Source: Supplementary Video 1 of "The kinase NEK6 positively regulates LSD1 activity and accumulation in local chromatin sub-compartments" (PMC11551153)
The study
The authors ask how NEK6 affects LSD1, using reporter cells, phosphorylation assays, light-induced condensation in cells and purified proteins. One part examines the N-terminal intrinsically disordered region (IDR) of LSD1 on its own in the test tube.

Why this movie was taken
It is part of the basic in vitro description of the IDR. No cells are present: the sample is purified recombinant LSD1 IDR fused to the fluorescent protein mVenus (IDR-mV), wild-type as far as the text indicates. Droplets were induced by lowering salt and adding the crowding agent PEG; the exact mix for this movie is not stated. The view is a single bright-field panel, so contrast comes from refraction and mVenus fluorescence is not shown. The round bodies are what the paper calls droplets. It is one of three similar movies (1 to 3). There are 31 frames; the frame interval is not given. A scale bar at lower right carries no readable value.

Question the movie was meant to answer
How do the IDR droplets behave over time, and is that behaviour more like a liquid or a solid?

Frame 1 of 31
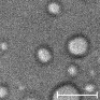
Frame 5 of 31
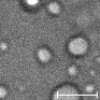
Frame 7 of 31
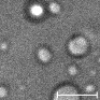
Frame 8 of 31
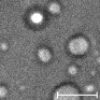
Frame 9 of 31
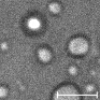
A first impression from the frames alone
The oval droplet never relaxes alone, yet its material becomes round at once after fusion. The frames show a stretched outline with the same tilt from frame 1 until the visitor covers it, then a nearly circular outline at frame 18. A fluid fast enough to round within one frame should have rounded the oval droplet too, unless something held it. Inference: a pinned contact line that the added volume freed or overran, or an older interior more viscous than the visitor's. The second option would mean droplets of different material age coexist in one sample.

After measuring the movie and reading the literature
Oval stuck droplet turns round after merging
In one filmed event, a small protein droplet stuck in place stayed oval until a floating droplet merged with it and the larger merged droplet was round when next visible; the likeliest, untested reason is that the glass held the small droplet's edge and the added liquid spread past it.

The observation holds for one event; its cause is untested, because these files contain no view of the glass contact, no non-stick control and no FRAP of this sample.

What is seen. Before the visitor arrives, the central droplet is oval (aspect ratio about 1.29) with a constant tilt and no trend over 13 frames. After being hidden for frames 14-17 it reappears merged, at 1.05, and stays near 1.04. The dark halo ring agrees, 1.146 to 1.044. It is not a common imaging fault: 4 of 6 settled droplets are clearly non-round with differing axes, and three of them remain so while the fused droplet is round. All six are immobile to within 0.24 px SD after drift removal.

What is inferred. A liquid drop on a surface can keep a non-circular edge when that edge is pinned; this is established wetting physics. Fusion more than doubled the projected area, and the new outline lies outside the old one at every angle, so the old edge was overrun rather than released. I put pinning at about 75%.

What counts against it. Of three fusion events, two became rounder, and Video 2 was only mildly oval to start with (1.11 to 1.03). Video 3 hardly changed (1.116 to 1.095 by one fit, 1.117 by another), although its ring area rose about 13%. The right-hand neighbour, nearly as large as the fused droplet, stays at 1.14-1.18, so size does not guarantee roundness. Threshold fits in Video 2 are too noisy to confirm the ring measure.

The rival of a stiffer, older interior (about 15%) remains open. The paper's FRAP on settled droplets is fast, about 11 s, with a mobile fraction of about 0.85, but on coated glass. My search for a buried oval core was negative, yet a synthetic core had to reach roughly 20-40 grey levels to be found, so that null carries little weight.

The paper uses these movies to show that area grows on fusion; nothing read treats shape or pinning, and Fig. 3f column 1 does not appear to show this event. The nearest opened paper, PMC11145189, already documents that condensates adhere to and spread on glass and that this can alter apparent material properties. What is left as new is one example in LSD1 IDR droplets: a caution that, in a sample like this, the outline of a settled droplet alone is a poor guide to whether it is liquid.

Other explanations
(1) Older, stiffer settled droplet swallowed by a fluid visitor: about 15%. For: it would also stay oval; the paper itself uses salt reversibility as an index of ageing. Against: fast FRAP recovery on settled droplets; no bump or lag in the outline. A search for a buried oval core found none, but the positive control shows this test is too weak: an injected core of +20 grey levels is only marginal (0.12 at the true angle; best 30 deg off), +40 is found, and -20 is found only marginally, while whole droplets have a contrast of about 60-75. The null therefore does not count against this rival, and a core of matched refractive index would be invisible.
(2) Unresolved pair, or one droplet wetting two nearby spots: about 7%, close to pinning. Outline is convex (solidity 0.98), no neck.
(3) Optical artefact: about 3%. Differing axes in the same frames argue against it.
(4) Larger droplets only look rounder: low. The right neighbour is nearly the same size and non-round, and blur would round the small droplet more.

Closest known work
Nearest opened: PMC11145189 (surface passivation for condensates, 2024). Same: condensates adhere to and spread on glass, even mPEG/BSA-treated, this can alter measured material properties, and fusion there is followed by ellipse aspect ratio. Differs: other proteins, and the passages read describe no oval droplet that rounds on fusion. Left as new: one such event in LSD1 IDR droplets.
PMC8924231 (opened; simulations, 2022): ageing faster than fusion gives aspherical arrested droplets, the idea behind rival 1; no surface.
PMC11919390 (opened; no match for pinning, pinned, hysteresis, circular or passivation): IDP condensate contact angles.
PMC8514506 (only the search opening): condensate fusion is governed by viscoelastic shear relaxation.
PMC8016194 (only the search opening): contact-line pinning and friction oppose droplet motion on solids.
No search hit described this exact event.

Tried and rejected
Buried oval core: residual texture repeats between halves (r = 0.7) but does not match the old footprint. The positive control shows weak sensitivity, so this is withdrawn as evidence against a stiff core.
Video 2 threshold fits are noisy (1.02-1.25 per frame after fusion; on averages 1.07-1.14 at two levels), so the dark ring was used; the thresholds do not firmly support rounding.
Video 3: whole-ring fits before fusion (1.26-1.33) are corrupted by the visitor touching the ring; cutting that sector leaves almost no change.
Right droplet's transient bulge in frames 7-9 (up to 1.33) moves round its edge and is gone by frame 10: probably a small floating droplet passing. Its axis SD of 48 deg is a wrap-around at 0/180, not rotation.

